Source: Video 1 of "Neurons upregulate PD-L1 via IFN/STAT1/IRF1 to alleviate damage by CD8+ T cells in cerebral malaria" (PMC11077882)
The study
The authors use mice infected with Plasmodium berghei ANKA, a model of experimental cerebral malaria (ECM), and cell culture to study how CD8+ T cells and neurons interact and how interferons act on neurons.

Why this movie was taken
To watch live the two cell types kept together. Primary cortical neurons from newborn C57BL/6J mice, matured for about 2 weeks, were co-cultured with CD8+ T cells purified from spleens of infected mice (5–8 days after infection), at 2 to 5 T cells per neuron. The view is a single grey transmitted-light panel with black side bars; no fluorescent colour, label, arrow, clock or scale bar is visible in the frames seen. The paper states one picture every 30 s for 4 h (EVOS M7000); the file has about 260 distinct frames, fewer than this implies, so the exact time per frame is unsure. The delay between adding T cells and filming is not stated.

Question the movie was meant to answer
How do the T cells and the neurons behave towards each other over time, and does either cell type change?

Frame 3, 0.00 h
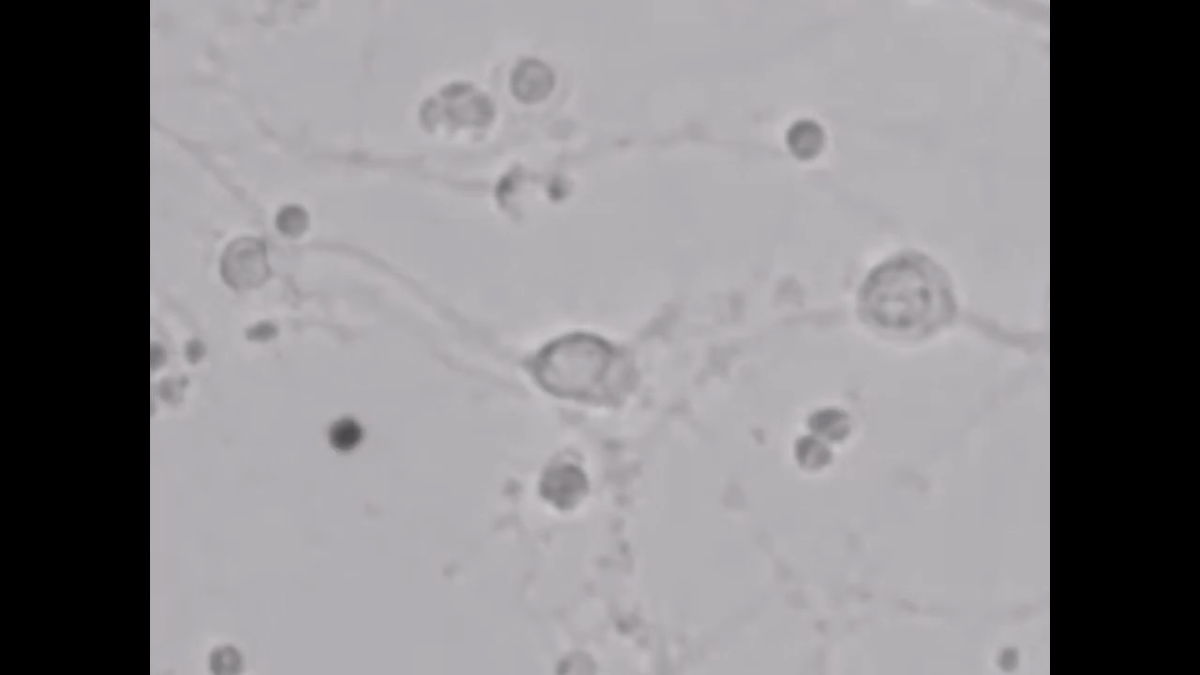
Two cell populations share this dish: cortical neurons matured for about two weeks, and CD8+ T cells primed in infected mice. A CD8+ T cell normally crawls over other cells, scanning their MHC class I molecules with its T-cell receptor. A match can make it stop, form a synapse and release perforin, granzymes and interferon-γ. Resting neurons usually carry little MHC class I, but in other work interferons raise it. These neurons come from newborn mice, with no infection described, so whether they present parasite antigen is uncertain. The test is whether the T cells ignore, visit or hold on to neurons, and whether the neurons then change.

At the start, the central neuron looks structurally intact: its soma is smooth-edged around a large pale nucleus and tapers into long, thin neurites. A second, rounder neuron keeps a process on its outer side. The small round cells, single or in pairs and clusters, are probably mostly T cells, though without a label some could be dying cells; the very dark one is ambiguous. One sits just below the central soma, and others lie near neurites, but proximity alone does not show adhesion. Patchy, beaded material beside this neuron may be thin neurites or older culture debris, so it cannot yet be blamed on T cells.

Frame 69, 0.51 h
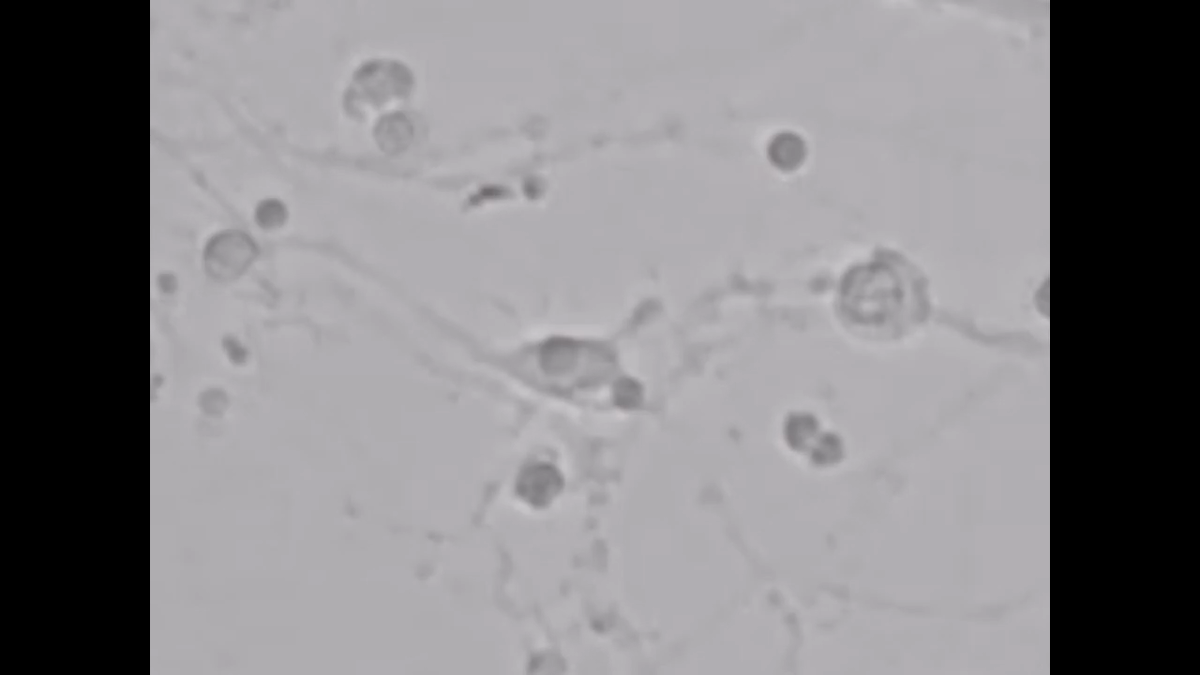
A small round cell, probably a CD8+ T cell, finds the central neuron and comes to rest against it. It enters as a blurred body near the soma at about 0.08 h, so it probably settled from the medium, then moves about one body width toward the neuron and pauses. A second short advance near 0.32 h leaves only a small gap, and it clearly touches the soma by about 0.5 h. This stop-and-go approach suggests active crawling, with adhesion perhaps beginning through integrin LFA-1 and neuronal ICAM while the T-cell receptor samples MHC class I. Contact alone does not show antigen recognition or killing.

The neuron's soma has become more spindle-shaped, with a darker round area inside, while its long neurites persist. Focus shifted midway and hid the nucleus between its two appearances, so early injury is only a possibility.

Elsewhere, a single cell moves beside the upper cluster and a pair rotates, whereas the cell below the soma stays put. The very dark body leaves the field rapidly, so it was probably floating and not engaged with a neuron.

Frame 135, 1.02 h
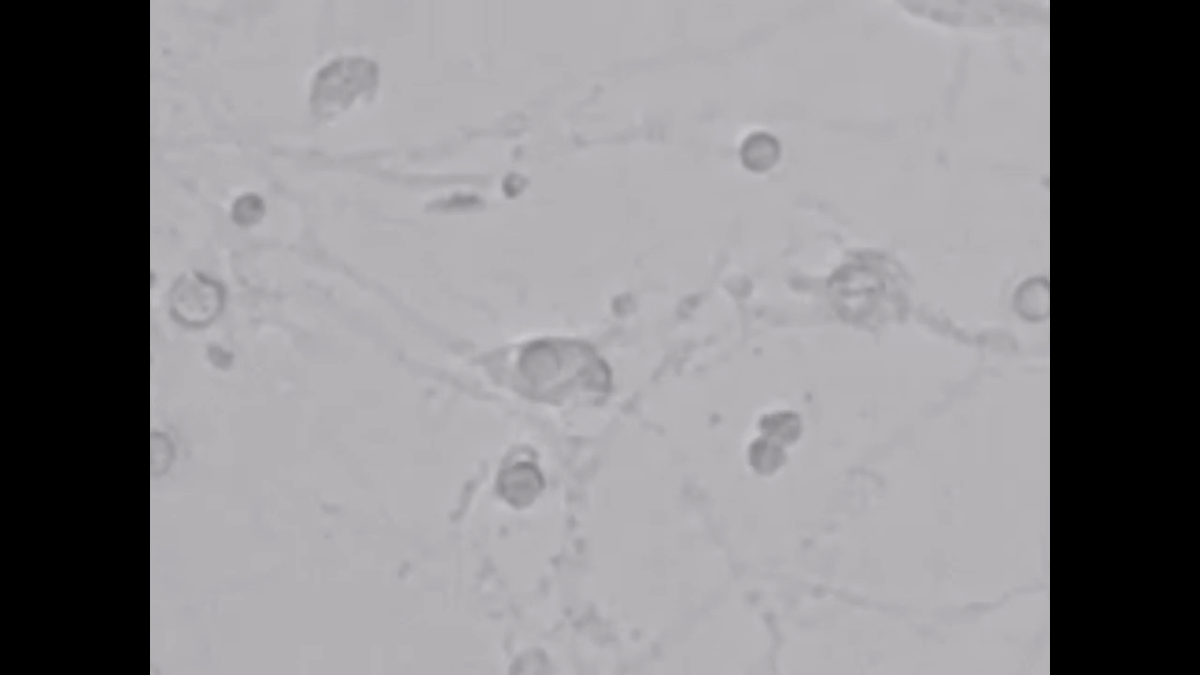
The CD8+ T cell (probable identity) has turned its visit to the central neuron into a prolonged, closer engagement, now about half an hour of clear contact. It presses against the soma's end from 0.59 to 0.76 h, and by 0.85 h its outline has merged with the neuron's, leaving a dark crescent there at 1.02 h. The T cell has probably spread on, over or under the membrane, as in synapse formation. Entry into the neuron is possible, but a flat view with a focus change cannot show it.

The neuron keeps a rounded, nucleus-like area of steady width and long neurites, so killing is not evident. Its short, bulb-tipped process loses its visible link, and the neighbouring stretched segments toward the second neuron become separate knobs between about 0.92 and 1.02 h. Neurite beading or retraction is possible, although focus may hide thin links.

By contrast, a round cell with an intermittent thin skirt leaves the upper cluster, crosses neurites without stopping and travels roughly nine body widths, a crawling pace. It may be an activated T cell or a contaminating microglial cell. Round cells therefore differ in whether they stay, but one holder and one passer-by do not show what decides it.

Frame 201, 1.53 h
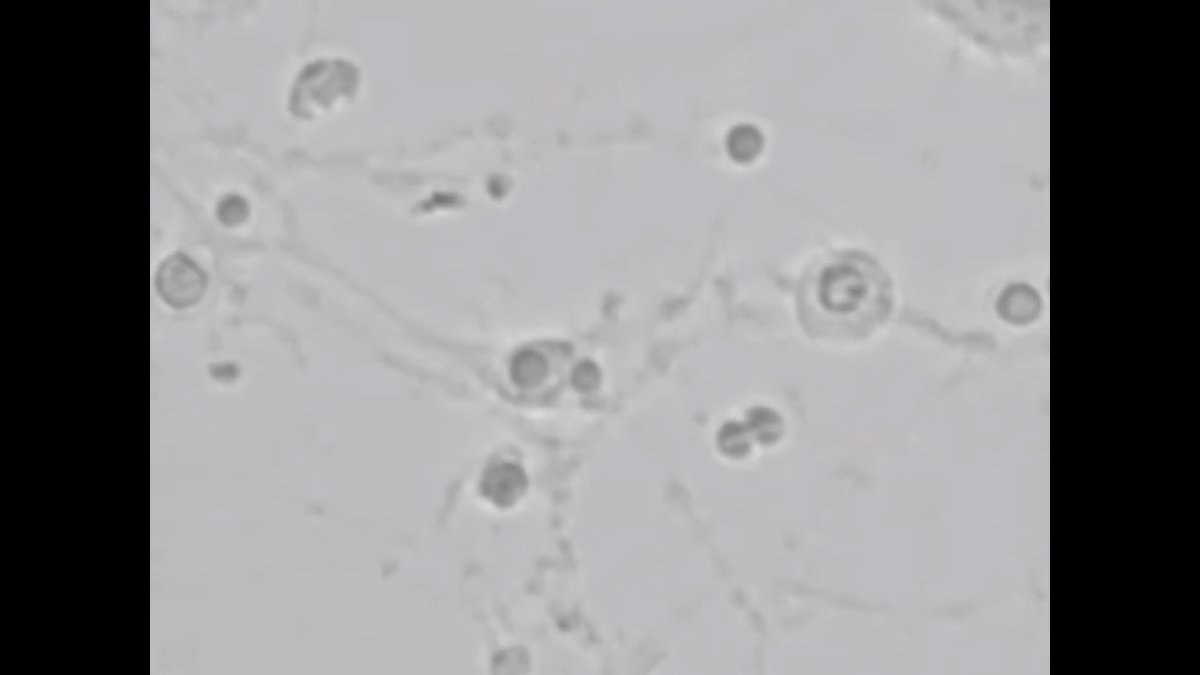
The CD8+ T cell (still a probable identity) keeps hold of the central neuron, now for about an hour, but changes from a spread to a compact form. The dark crescent at the soma's end resolves into a separate rounded body by 1.10 to 1.19 h and stays in contact through 1.53 h, with a small lobe beneath it that shrinks. This weakens my earlier suggestion of entry: the cell was more likely flattened against, over or under the soma, and has partly rounded up without detaching.

The clearest nuclear change is in the second neuron, which has no obvious T cell on its soma. Its nucleus-like area narrows from nearly two T-cell widths at 1.0 h to about one and a half by 1.53 h, and its inner texture gathers into a dark, C-shaped rim. It is over a quarter narrower than at 0.57 h under the same focus, while other round cells keep their size, so this is probably real shrinkage or rounding-up of the nucleus, as in early injury. Its cause is not visible.

The central neuron's nucleus-like area darkens with focus but keeps its width. Its soma draws in its tapered end, which may be a mild response. Its long neurites persist, with no blebbing or rupture.

Nearby, the paired round cells rotate about each other without separating, showing adhesion that is not specific to neurons.

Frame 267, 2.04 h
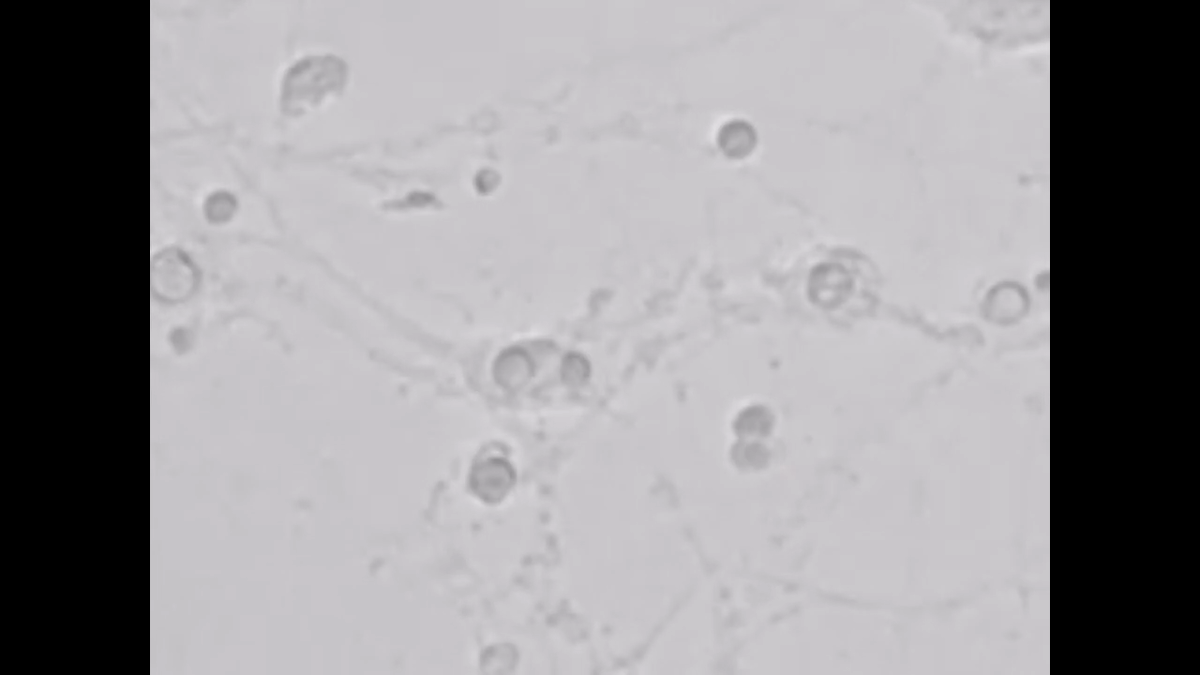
The CD8+ T cell (probable identity) keeps its hold on the central neuron, now for about an hour and a half. It is less round by 2.04 h and lies flush against the soma's end, perhaps because it has flattened again along the contact, but it neither leaves nor spreads out as before. In other systems, cytotoxic T cells often let go once a target starts dying, and a stalled kill prolongs contact. Persistence could therefore mean inefficient killing, continued signalling such as interferon-γ release, or simple adhesion.

The neuron shows no clear further injury: its soma outline and long neurites remain, without blebbing or rupture. Its nucleus-like area is dark until about 1.9 h, pales at 1.95 h, darkens again at 1.98 h and pales once more as focus shifts and most cells change together, while its width stays nearly constant. Tone is therefore no evidence of nuclear condensation here.

The second neuron differs. Its halo-like rim fades with the same focus shift, but its nucleus-like area stays narrow, about one and a half T-cell widths, at both focal levels. Its shrinkage is therefore not explained by focus, and it has largely levelled off.

The paired round cells rock back and forth while still joined, and the cell below the soma stays in place.

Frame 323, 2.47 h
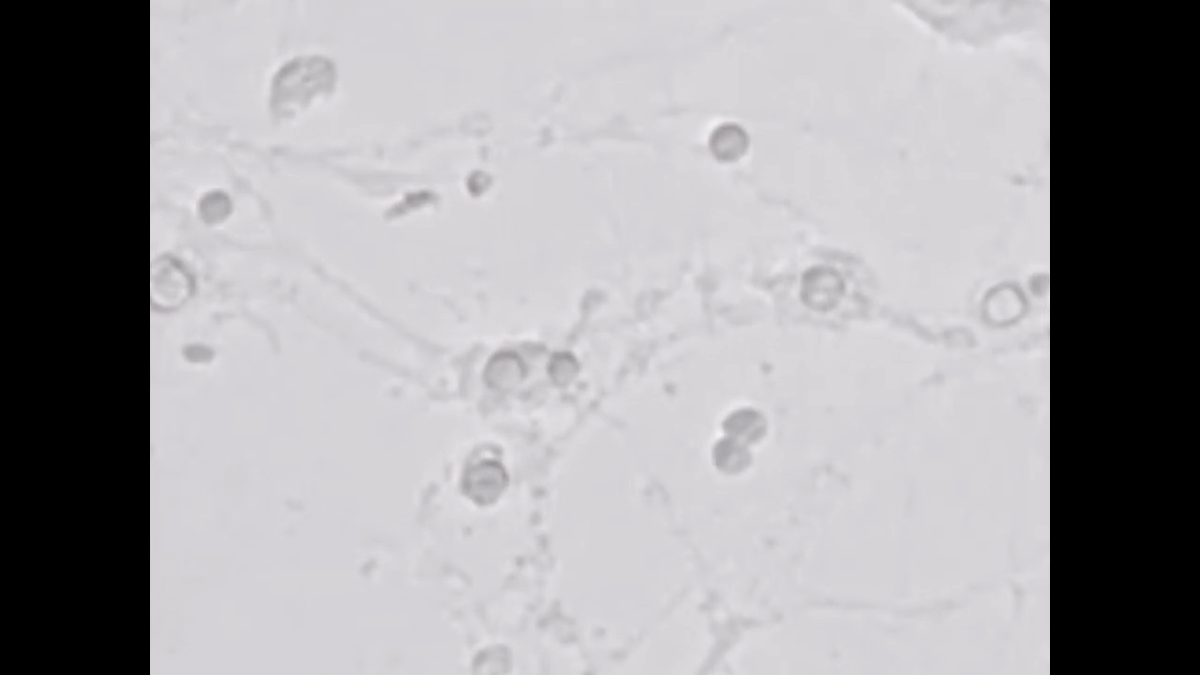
The CD8+ T cell (probable identity) still holds the central neuron after about two hours. It shifts between narrower and rounder outlines against the soma's end, and by 2.47 h it is compact and bulges slightly outward. It has not detached, so adhesion probably continues, but this small change does not show signalling or killing.

The neuron keeps its nucleus-like area and long neurites, without clear rupture. Small granules show beneath the contact; they could be neurite beads, debris or tiny blebs. The thin link to the bulb-tipped process is visible again in this interval, which weakens my earlier suggestion that it had retracted. The second neuron's nucleus-like area stays narrow, with no sign of recovery.

Elsewhere, a small body beyond the left neurites turns and alternates between round and elongated outlines, as it has from the start. It is smaller than the attached cell, so it may be a tumbling fragment or a small cell, and crawling is not shown. The joined pair keeps turning as a unit, and a branched process thickens at the lower neurite junction, perhaps a growth cone or glial extension. Motile and held cells therefore coexist.

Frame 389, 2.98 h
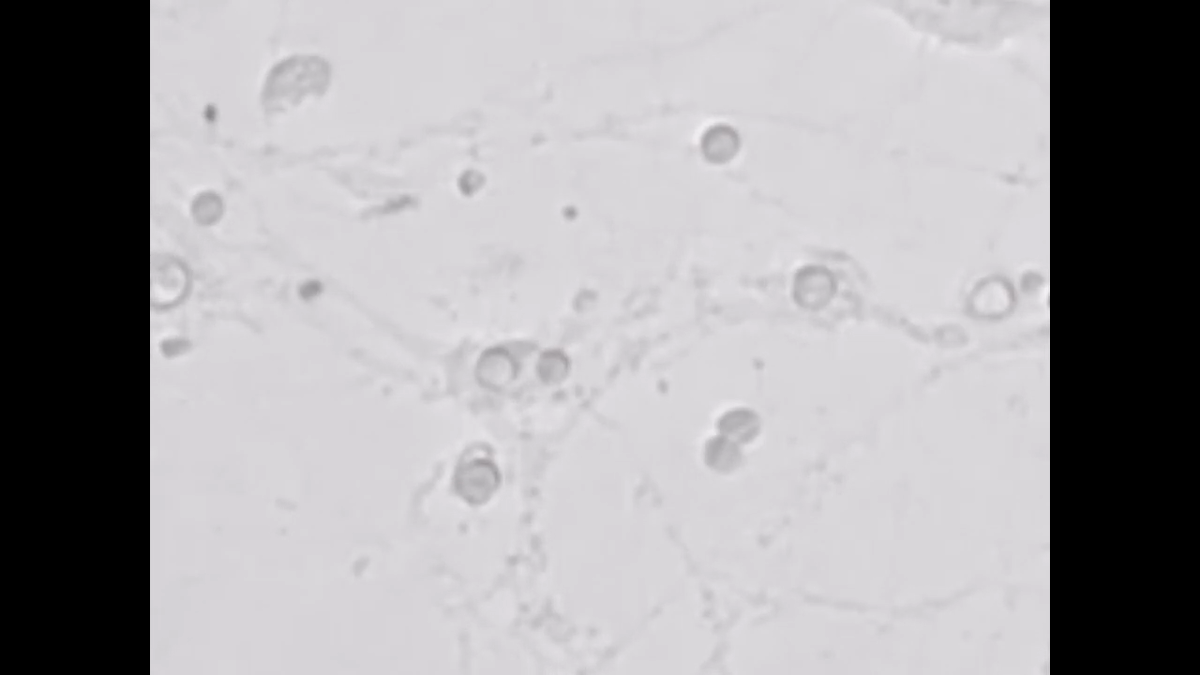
The CD8+ T cell (probable identity) keeps its hold on the central neuron for about two and a half hours in all, staying compact at the soma's end without spreading, crawling on or letting go. The neuron tolerates this without rupture: its soma and nucleus-like area keep their outlines. Granules beneath the contact persist, with perhaps one or two more by 2.98 h, so local blebbing or neurite beading is possible but unproven. The left neurites and bulb-tipped process look fainter at the end, but focus shifts, so this is not evidence of degeneration. The second neuron's nucleus-like area remains small, so its earlier shrinkage lasts.

Other cells vary. The small elongated body beyond the left neurites keeps turning and edges outward by less than its own length, which fits tumbling as well as slow crawling. The joined pair swings around and back, so it rocks more than it steadily rotates. A round cell at the lower margin disappears by 2.81 h, having crawled away or detached. The branched process thickening nearby thins again, suggesting a temporary extension. Small dark bodies come and go, some blurred, and are probably floating debris, not fragments of this neuron.

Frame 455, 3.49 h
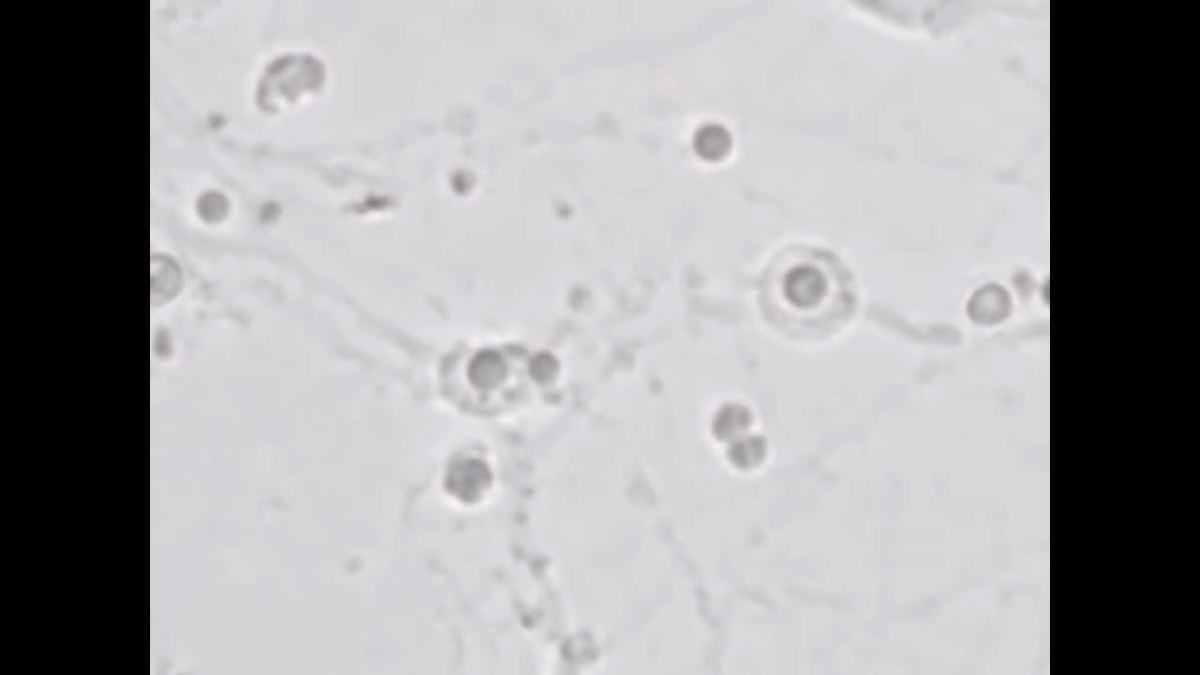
The CD8+ T cell (probable identity) keeps its hold on the central neuron for about three hours now, still compact at the soma's end. The neuron remains intact enough to keep its soma and left neurites. Its nucleus-like area is dark at 3.07 h, pale at 3.24 h and dark again by 3.32 h. A condensing nucleus would not reverse so quickly, and all cells change tone together, so focus explains this. The second neuron's halo-like outline comes and goes with the same shifts, but its nucleus-like area stays at about one and a third T-cell widths at both focal levels, so its smaller size is real. Granules under the central contact persist at both focal levels, so they are real structures, but beads, debris and blebs remain possible.

A small dark body crosses the left neurites by 3.32 h, then slows beside a round cell. Its neighbours stay put, so it is probably a small crawling cell, though drifting debris is possible. A rounded body also reaches the beaded process below by about 3.3 h and lingers, without proven adhesion. The joined pair keeps rocking and deforming, so its cells are probably alive.

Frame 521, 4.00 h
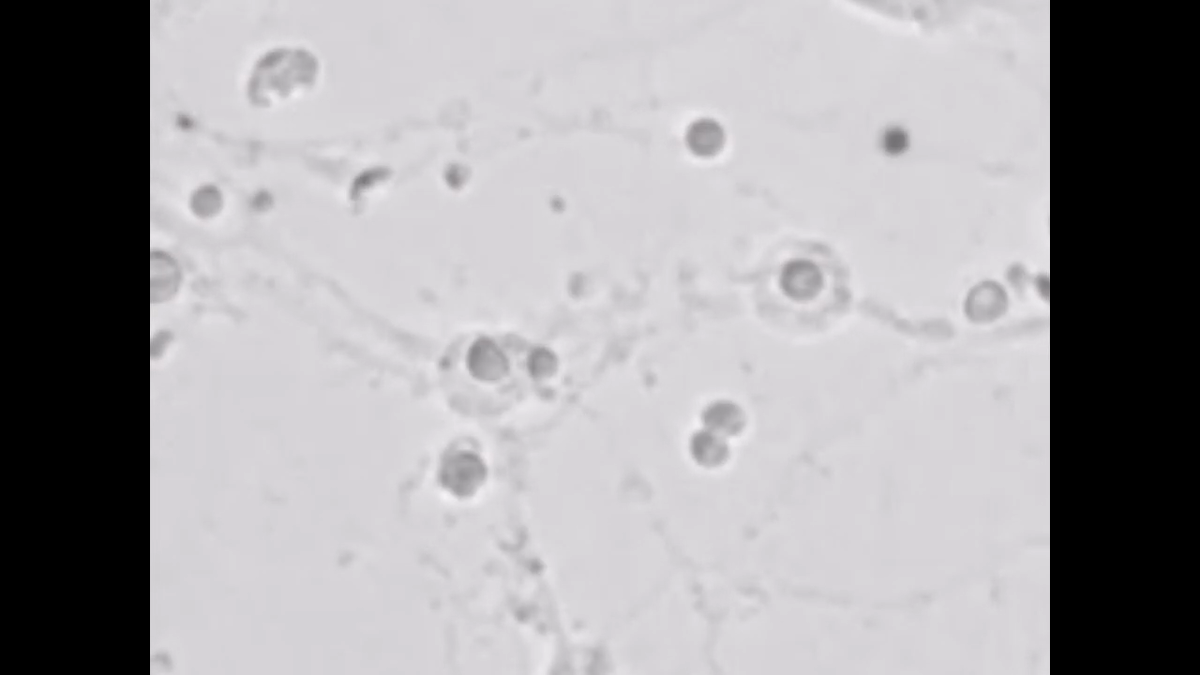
The CD8+ T cell (probable identity) holds the central neuron to the end, about 3.5 hours after clear contact began, staying compact at the soma's edge. This is stable adhesion, perhaps supported by integrins and T-cell receptor sampling, but the movie cannot show antigen recognition. The neuron keeps its soma and left neurites without rupture, so no rapid lysis occurred. Its nucleus-like area pales and darkens with other cells through focus, ending dark. It looks less round, almost teardrop-shaped, across both focal levels, so mild deformation is possible. Granules within the lower soma fade while one beneath the T cell remains, giving no support for progressive blebbing. The second neuron's nucleus-like area ends still small, without rupture. Slow injury or interferon-driven gene changes would be invisible here.

The joined pair swings about a quarter turn by 3.66 h, then largely holds that orientation. A thin, dark body lying above the left neurites curves into a comma by 4.00 h. It had a similar curve at the start and creeps only slowly, so it may be a sluggish or dying cell or debris as much as a T cell. A dark body that enters by about 3.8 h and moves quickly is probably floating.

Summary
Activated CD8+ T cells crawl, sample MHC class I and, after recognition, can deliver granules or interferon-γ. Here a probable T cell came close to the central neuron by about 0.34 h and clearly touched it by 0.5 h. It flattened against the soma's end (dark crescent, 1.02 h), became compact by about 1.2 h and stayed to 4.00 h. Other round cells varied: one crossed neurites without stopping, a joined pair rocked, and several barely moved.

The neurons changed differently. The second neuron, with no obvious T cell on its soma, showed the clearer change: its nucleus-like area narrowed from about two T-cell widths at 0.57 h to about 1.4 at 1.54 h and 1.3 by 3.07 h, roughly a third overall, and did not recover. This holds at matched focus, while other round cells kept their size. The contacted central neuron's nucleus-like area stayed nearly constant from about 0.45 h onward. It may have looked larger before that, but a focus change hides the transition. Its soma lost its tapered end between about 1.0 and 1.8 h and became rounder. Neither neuron ruptured, and some neurites persisted. Times are approximate.

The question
The movie answers partly. It clearly shows one small round cell, probably a CD8+ T cell, approaching and holding a neuron for about 3.5 h, and changing from spread (1.02 h) to compact (2.04 to 4.00 h). Other cells pass by or stay apart, so behaviour is mixed.

At least one neuron probably changes too: compare the second neuron at 0.57, 1.54 and 3.07 h for its smaller nucleus-like area, and the central one at 0.36 and 1.83 h for a blunter soma. The movie does not show that T-cell contact caused this, because the stronger nuclear change is in the neuron without an attached cell. There is no T-cell-free control here, and antigen recognition, interferon responses and death are not visible. In other work, activated CD8+ T cells from mice with cerebral malaria damaged cultured neurons within 24 h, whereas naive ones changed them only slightly [PMC9208218].

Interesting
The second neuron's nucleus-like area shrinks without an attached T cell. This could reflect a soluble factor such as interferon-γ, a missed contact, stress from culture and light, or a flat nucleus rounding up. I am fairly sure of the narrowing, unsure of its cause. Image nuclear-dye-labelled neurons at fixed focus with T cells, T-cell-conditioned medium, interferon-γ-receptor blockade, or no additions.

The attached cell spreads, then becomes compact without letting go. This could be a synapse maturing, a stalled kill, or adhesion alone. The shape change is fairly certain, its meaning is not. Label T-cell actin, lytic granules and calcium, and compare perforin-deficient or LFA-1-blocked T cells and MHC-class-I-deficient neurons.

Two round cells stay joined for four hours while rocking. They may be adhering activated T cells or daughters of a recent division; no division is seen here, but in another movie of this study a round cell beside a neuron divides and its daughters stay joined. The persistent pairing is clear, their identity is not. Mix T cells carrying two different labels: adhesion would give mixed pairs, division only matching ones.

